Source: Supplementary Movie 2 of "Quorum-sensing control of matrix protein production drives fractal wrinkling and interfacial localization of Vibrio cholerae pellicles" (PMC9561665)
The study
The authors grow pellicles, which are bacterial communities at a liquid-liquid interface, from Vibrio cholerae and test what matrix proteins and quorum-sensing regulators do in shaping them. They use mutants, time-lapse imaging and gene expression measurements.

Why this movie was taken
It tests a strain lacking two extracellular matrix proteins, RbmC and Bap1 (Rg ΔrbmC Δbap1). Rg is a rugose parent strain that makes excess matrix because of a vpvC mutation. Earlier work found that these proteins encase cell clusters and affect biofilm surface properties. Cultures in LB medium were overlaid with mineral oil in wells of a 12-well plate and kept at 20-21 °C. This is a single top view of the pellicle culture, taken with a vertically mounted camera and telephoto lens. No fluorescent marker is described; the image shows the material as the camera sees it. The printed clock runs from 27:55 h to 61:55 h; 69 frames, so about 30 min apart. Scale bar 4 mm. The paper does not identify the bright spots near the rim.

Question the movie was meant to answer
How does the pellicle develop and change over time when both RbmC and Bap1 are missing?

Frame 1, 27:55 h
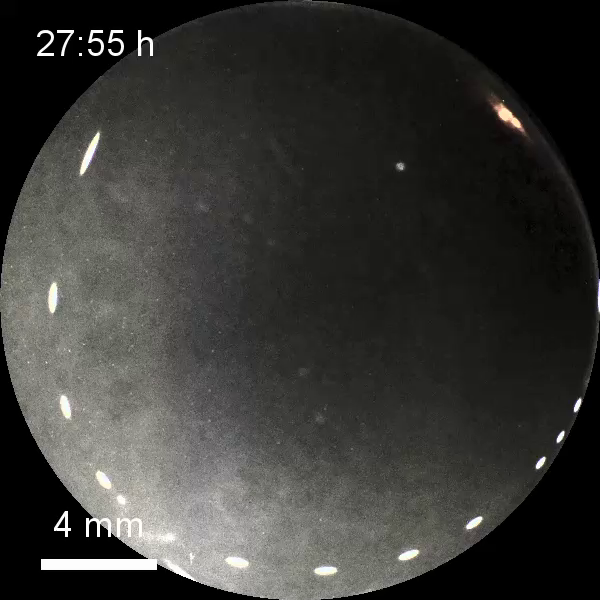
This is a community of *Vibrio cholerae* in LB medium, capped with mineral oil, where cells can gather at the liquid-liquid boundary and build a pellicle. The rugose vpvC background is known to keep cyclic di-GMP high, which drives overproduction of the matrix: Vibrio polysaccharide (VPS) and the proteins RbmA, RbmC and Bap1. In other biofilm work, RbmA links neighbouring cells, while RbmC and Bap1 bind VPS, encase clusters and help the biofilm hold to surfaces. As a pellicle that stays cohesive grows within fixed walls, compression can buckle it into wrinkles. This strain should still make VPS and RbmA, so the movie asks whether those alone can support a continuous film, let it store and release stress, and keep it intact as it ages.

At about 28 h the community shows no mature architecture. A faint, cloudy mottling and scattered fine specks, clearest where the lighting is strongest, are probably cells and small aggregates at or just below the interface. I see no wrinkles, folds or tears, so there is no sign yet of buckling. A thin, flat film may already be present, but this top view cannot separate it from turbid culture beneath, and the darker side is mostly a lighting effect rather than bare interface.

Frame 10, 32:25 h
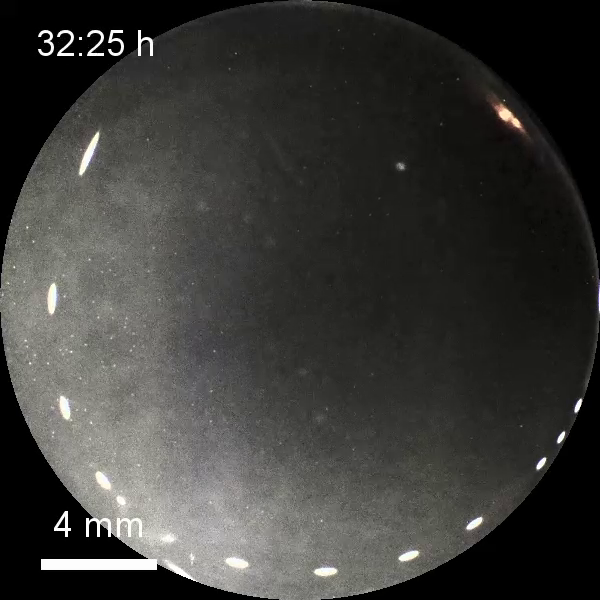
The community is probably still adding cells and matrix at the oil-medium boundary, but it has not buckled. Pinpoint specks gradually become brighter and more numerous, most clearly toward the better-lit wall, and many hold the same positions over these 4.5 h. Particles free in liquid would be expected to drift or settle, so the fixed pattern suggests that small aggregates are held in a thin, coherent layer, perhaps by VPS and RbmA. They could instead be droplets or clusters stuck to another surface, since this view does not resolve depth.

Meanwhile the blurred patches and coarse mottling lose contrast. A film or culture that is becoming denser and scattering more light could veil whatever lies beneath, which fits growth, though it does not show where the cells are accumulating. No wrinkles or tears are visible, so any compressive stress from growth has probably not yet reached the buckling threshold. The lack of wrinkles cannot yet be blamed on losing RbmC and Bap1.

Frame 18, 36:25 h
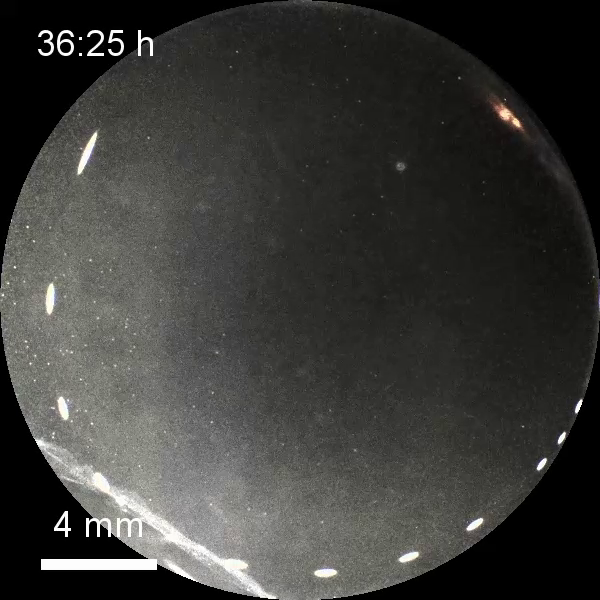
The community has formed a coherent pellicle, and it has now given way along one stretch of the wall. Until 35:55 h the film kept building: specks roughly doubled on the dimmer side, and the blurred spot beneath lost about a third of its brightness, as if veiled by more cells and matrix. The speck pattern also crept outward together by up to about 0.1 mm, as one connected sheet would, pushed by growth or by slow movement of the liquid interface. Then, between 35:55 and 36:25 h, a bright, multi-stranded band about 10 mm long appeared, cutting across the well edge as a nearly straight chord. Growth and matrix secretion are too slow to build this in half an hour, so existing film was probably gathered into folds that scatter more light.

The likeliest cause is that the film's edge peeled from the wall and was drawn inward between two points still attached. The sliver behind the band is smoother and darker, as expected of thinned or lost film, though a fold in intact film is possible. Specks elsewhere barely moved in that half hour, so the failure is local. Weak wall adhesion would fit: on agar, rugose biofilms lacking Bap1 and RbmC had adhesion below the detection limit (PMC6453567). This movie alone cannot show that cause.

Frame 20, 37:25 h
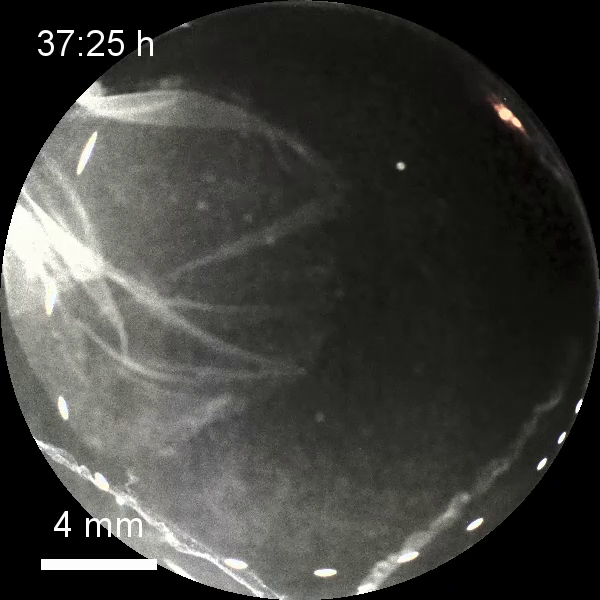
The pellicle has failed across most of the well; the local peel at 36:25 h was the first stage. By 36:55 h most of the sheet had pulled away and gathered into folds fanning out from one point near the wall, leaving a ragged strip along the opposite edge. The part that still held its speck pattern had collapsed too by 37:25 h, leaving a dense bundle at the wall with trailing strands. A second folded band stays anchored farther along the wall, and brighter film still lines the arc of wall between it and the bundle, so the wall has not been cleared completely.

Almost none of the specks on the vacated side remain in place, and the hazy spot there sharpened and more than doubled in brightness, as if a veil had been lifted. Both strongly support film loss and place the lost specks in the film. The blurred strands have probably sunk below the interface. Coherent folding fits mechanical detachment better than dispersal into single cells, so VPS and RbmA probably still hold the cells together. Without RbmC and Bap1, attachment to the wall or interface may be the weak link, but stored stress, film weight or fluid motion could have driven the movement.

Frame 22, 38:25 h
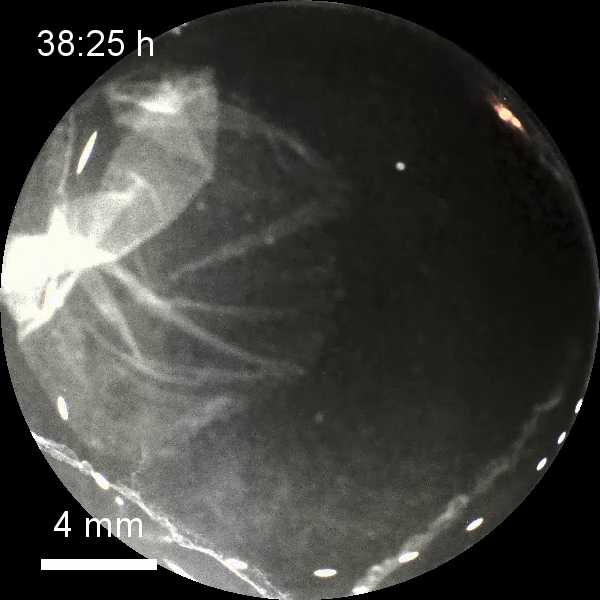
The remaining film has torn from another stretch of wall and folded up, so detachment is proceeding in bursts. Until 37:55 h the layout held, although the strands beside the bundle and the wall-anchored band shifted and thickened. By 38:25 h the tethers and the band had been replaced by a translucent, creased sheet joined to a larger, denser bundle. The arc of wall between them darkened abruptly, leaving a dark gap beside the sheet, while the sheet appeared farther into the well. Film that had spanned this arc most likely lost its wall attachment and was folded inward.

Creasing into a sharp-edged sheet, without visible dispersal, supports retained cohesion, probably through VPS and RbmA, while wall attachment gives way. The strands reaching toward the centre barely moved, so they have probably settled on the bottom or snagged there. Some specks beside the sheet also stayed put, so those probably lie below the film rather than in it. The trigger is not visible; sinking film may pull on the remaining anchors.

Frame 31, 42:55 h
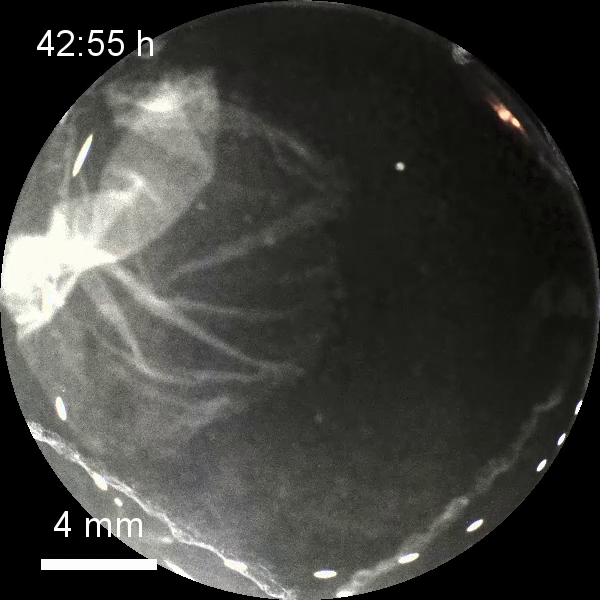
The collapsed pellicle has largely come to rest, and detachment has slowed from whole sheets to small local adjustments. Over 4.5 h the dense wall bundle, creased sheet and central strands keep nearly the same layout, which fits material that has settled or remains anchored, with most of its stored stress spent. The strands do not visibly break up, so the matrix, probably VPS and RbmA, still holds them together.

The wall-side strip is the restless part. A thin thread reaching from it toward the settled film persists to 39:55 h, shrinks to a small loop on the strip at 40:25 h and then is lost from view. A similar thread shows again at 42:25 h, when the strip itself shifts, and is gone half an hour later. The strip is probably loose and flexible, with the thread folding back and swinging out. Faint patches near the opposite wall by 39:55 h, and a small bright tuft at the rim by 41:55 h, each appeared within half an hour, so they are more likely residual film peeling than new growth.

The sheet's creases and edge have softened very slightly, perhaps because it sank a little or because cells above it scatter more light. The vacated area shows no clear replacement film, though a thin, flat one could be missed.

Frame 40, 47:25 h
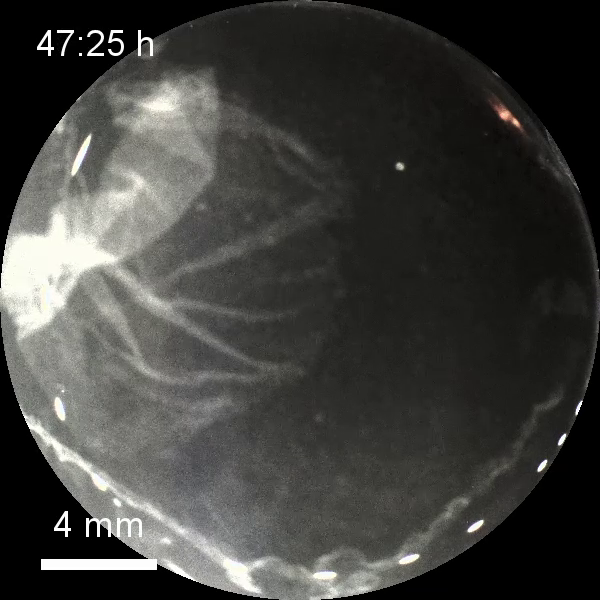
The remaining wall-side film has given way in another abrupt step, while the main collapsed mass has stayed put. Little changed until 44:25 h. By 44:55 h the ragged, double-stranded strip had become a straighter, more compact cord, and lobed folds had appeared at the rim where it meets the strip along the neighbouring wall. Existing film most likely slipped or peeled there and was gathered up, since growth could hardly build such folds within half an hour. The straightening suggests that the cord was pulled taut, and its later stability that it found new anchors. It folded without visibly fragmenting, again fitting a matrix that stays cohesive while its attachment fails.

The small tuft at the opposite rim, still present at 45:55 h, is gone by 46:25 h, which again favours loose residual film over new growth. The bundle, creased sheet and central strands barely move. The vacated area still shows no increase in specks, so no replacement pellicle can be recognised there. Only about 10 h have passed since the collapse, though, and the first film was itself hard to see at 28 h, so this does not yet show that regrowth is slow.

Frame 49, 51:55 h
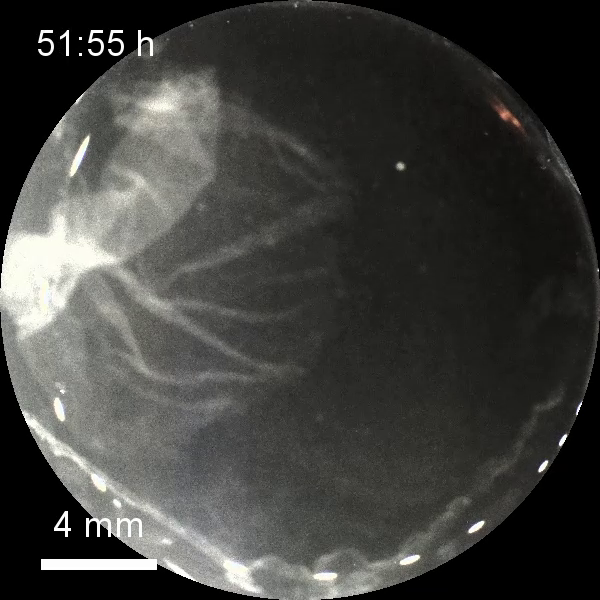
The collapsed pellicle has settled into a mechanically quiet state, with no new tearing, folding or detachment over 4.5 h. The dense wall bundle, creased sheet and fan of central strands keep their layout, and the cord and lobed folds formed at 44:55 h also hold, so their remaining anchors are enough for whatever load is left.

The settled material keeps fading slowly. The sheet and strands have lost about a fifth of their contrast since 38:55 h, and so has the hazy spot that was there before the film formed. A shared loss in unrelated structures points to something above them, probably denser culture or a thin layer of cells at the interface, more than to relaxation of the old matrix. Sinking could add to it for the strands. The strands do not visibly break up, so there is no sign of large-scale dispersal, although single cells leaving would not be visible here.

The vacated area still shows no opaque or wrinkled replacement, and specks have not yet multiplied there. About 14 h have passed since collapse, less than the first film needed to become conspicuous, so this is not evidence of blocked regrowth. Many cells and much matrix left with the first film; depleted nutrients or quorum sensing, whose regulator HapR represses the VPS genes (PMC3575383), could also matter. None is tested here.

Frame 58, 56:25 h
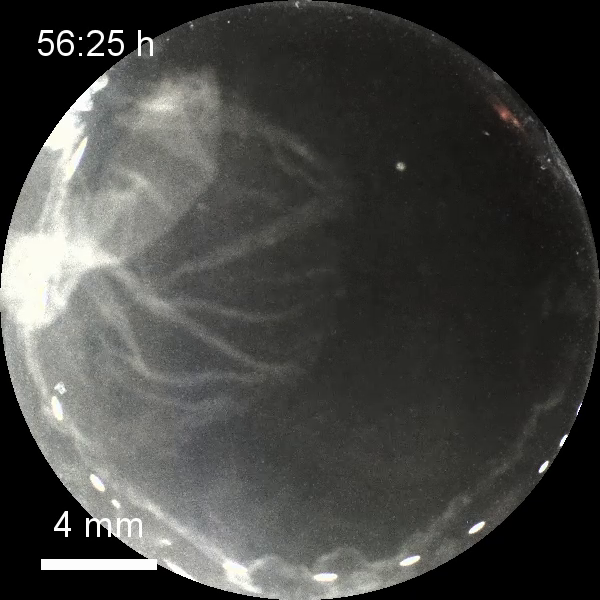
The wall-side community has undergone another abrupt mechanical rearrangement, so the quiet state at 51:55 h was only a pause. Between 52:25 and 52:55 h dense material appeared along the wall beside the creased sheet, with bands running from the main bundle along the wall in both directions. The taut cord lost its straight wall-side end and now curves toward the bundle, so its anchor there probably slipped. Growth is unlikely to build these bands within half an hour. Film still at the interface was more likely gathered up, either wall remnants or a thin replacement too transparent to see.

The sheet and central strands did not shift, which fits settled material mechanically separate from the film that moved. The new bands then persist to 56:25 h without visibly fragmenting, again favouring cohesion with failing attachment.

Meanwhile the interface is probably being recolonised. From about 54:25 h faint specks begin to multiply across the vacated area, about 17 h after the collapse, and many recur at the same positions an hour later, as aggregates held in a thin new layer would. The sheet, strands and the fixed spot beneath fade together, which fits veiling by renewed growth better than loosening of the old matrix.

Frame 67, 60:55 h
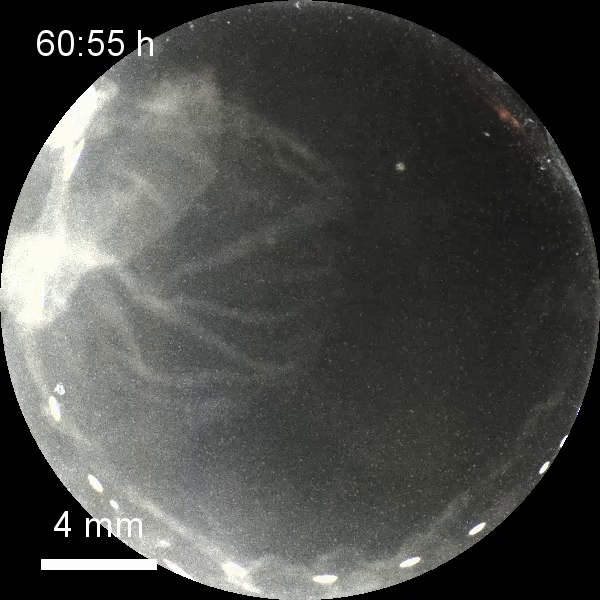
The community is rebuilding what is probably a thin film across the area the first pellicle vacated, about a day after its collapse. Fine specks more than double in number across the dimmer part of the well over these 4.5 h and brighten most clearly from 58:55 h. Most keep the same positions over 2 to 3 h, so they are held in a layer or on a surface rather than drifting in the medium. Meanwhile the settled sheet and strands lose contrast without changing layout, and the spot that sharpened when the first film left dims again, to about the level it had at 34:25 h beneath the first film. A shared fading of material that stays in place favours veiling by new growth over matrix loosening. The new cover has reached that level in about a day, so regrowth is not obviously slower than the first build-up. Denser liquid culture probably contributes to the haze.

At the wall beside the sheet, dense material spread abruptly into the dark gap between 58:55 and 59:25 h, then stayed. Film was probably gathered or slipped there again, so wall attachment remains unreliable. The new layer shows no wrinkles, so it has probably not built enough compressive stress to buckle.

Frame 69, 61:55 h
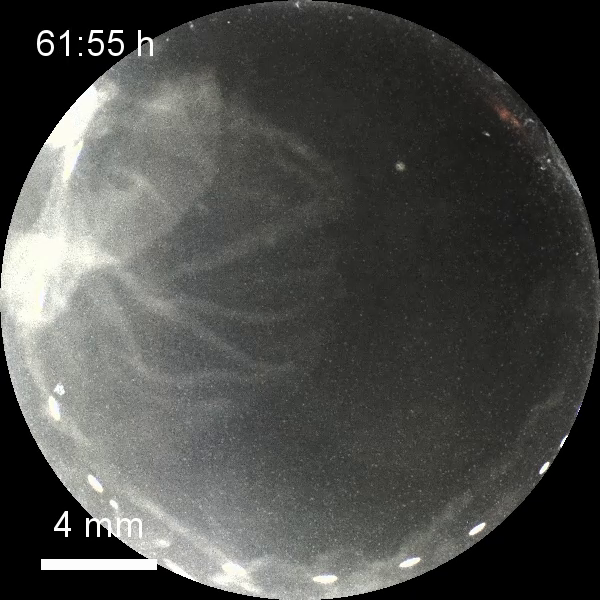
The community makes no further large-scale move in this last hour. The wall bundle, creased sheet, central strands and rim folds keep their layout, so the remaining anchors carry the load for now. The dense material that spread beside the sheet at 59:25 h also stays put, which fits a slip that has come to rest. Specks still increase slightly across the well and nearly all earlier ones hold their places, so the probable new layer is still filling in, without wrinkling.

Over the whole movie, a coherent film formed, detached in bursts of half an hour or less, folded without visibly fragmenting, and was then probably replaced by a new thin layer. This suggests that the matrix left without RbmC and Bap1, probably VPS and RbmA, can hold cells together, while attachment to the wall or interface is the weaker link. Assigning that weakness to the missing proteins needs the parent strain for comparison.

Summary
*Vibrio cholerae* cells build a pellicle by embedding themselves in secreted matrix at the oil-medium boundary. This rugose strain should still make VPS and RbmA but lacks RbmC and Bap1. From 27:55 to 35:55 h, fine specks brightened and multiplied, many holding their positions, while a fixed spot beneath dimmed. This suggests aggregates held in a thin, flat film that kept building.

Between 35:55 and 36:25 h the film gave way along one stretch of wall. By 37:25 h most of it had folded into a dense bundle at the wall with trailing strands; the specks vanished from the vacated area and the spot beneath more than doubled in brightness. Further abrupt steps followed by 38:25, 44:55, 52:55 and 59:25 h, each probably film slipping from an anchor and being gathered up. Between steps, the bundle and central strands hardly moved, though a loose strip at the wall shifted. The folded film did not visibly fragment, so the remaining matrix probably kept cells together while attachment failed.

From about 54:25 h, clearly from 58:55 h, specks multiplied again and kept their places, while haze increasingly veiled the collapsed material, probably because a thin new film was forming. It had not wrinkled by 61:55 h.

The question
The movie answers partly. Without RbmC and Bap1, the community still forms a coherent film, but that film detaches and collapses without first showing visible wrinkles, and probably grows again. The frames from 35:55 to 38:25 h show this best: material folds into strands and a creased sheet faster than growth could build them. The 42:55 and 56:25 h frames show the collapsed film keeping its form, and 61:55 h shows probable regrowth.

The course of events is clear; its cause is not. This is one well, seen from above, without the parent strain or single mutants. Other evidence points to adhesion: the parent strain in a similar oil-covered well was reported to wrinkle at about 26 h (PMC8157956), and biofilms lacking both proteins had undetectable adhesion to agar (PMC6453567). In the study's companion movies, a strain lacking RbmA instead keeps a film across the well that wrinkles by 57:55 h, and a side view of the present strain shows film peeling and hanging from the wall into the medium.

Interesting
1. The film failed while flat. Compression may never have reached the buckling threshold, or failing anchors may have released it first. On agar, the same double deletion let biofilms delaminate straight from a flat film (PMC6453567). I am fairly sure no large wrinkles formed, but not why. Interfacial rheology and wells with more adhesive walls, alongside the parent strain, would test this.

2. The collapsed strands kept their layout for about a day, so VPS and RbmA may be enough for lasting cohesion. I am confident of the persistence. The sheet, strands and fixed spot faded together, which favours veiling over matrix loosening. Fluorescent cells imaged in depth, with and without RbmA, would confirm it.

3. Specks began to multiply again about 17 h after collapse, and by about 24 h the new cover veiled the fixed spot as much as the first film did at about 34 h of culture. Regrowth is therefore not obviously slower than the first build-up, despite the lost cells, used medium and possible quorum-sensing repression of matrix genes. Surviving wall film or dense culture may reseed the interface. I am moderately sure a new layer formed. Removing the film, replacing the medium and following a matrix-gene reporter, including in a quorum-sensing mutant, would test this.

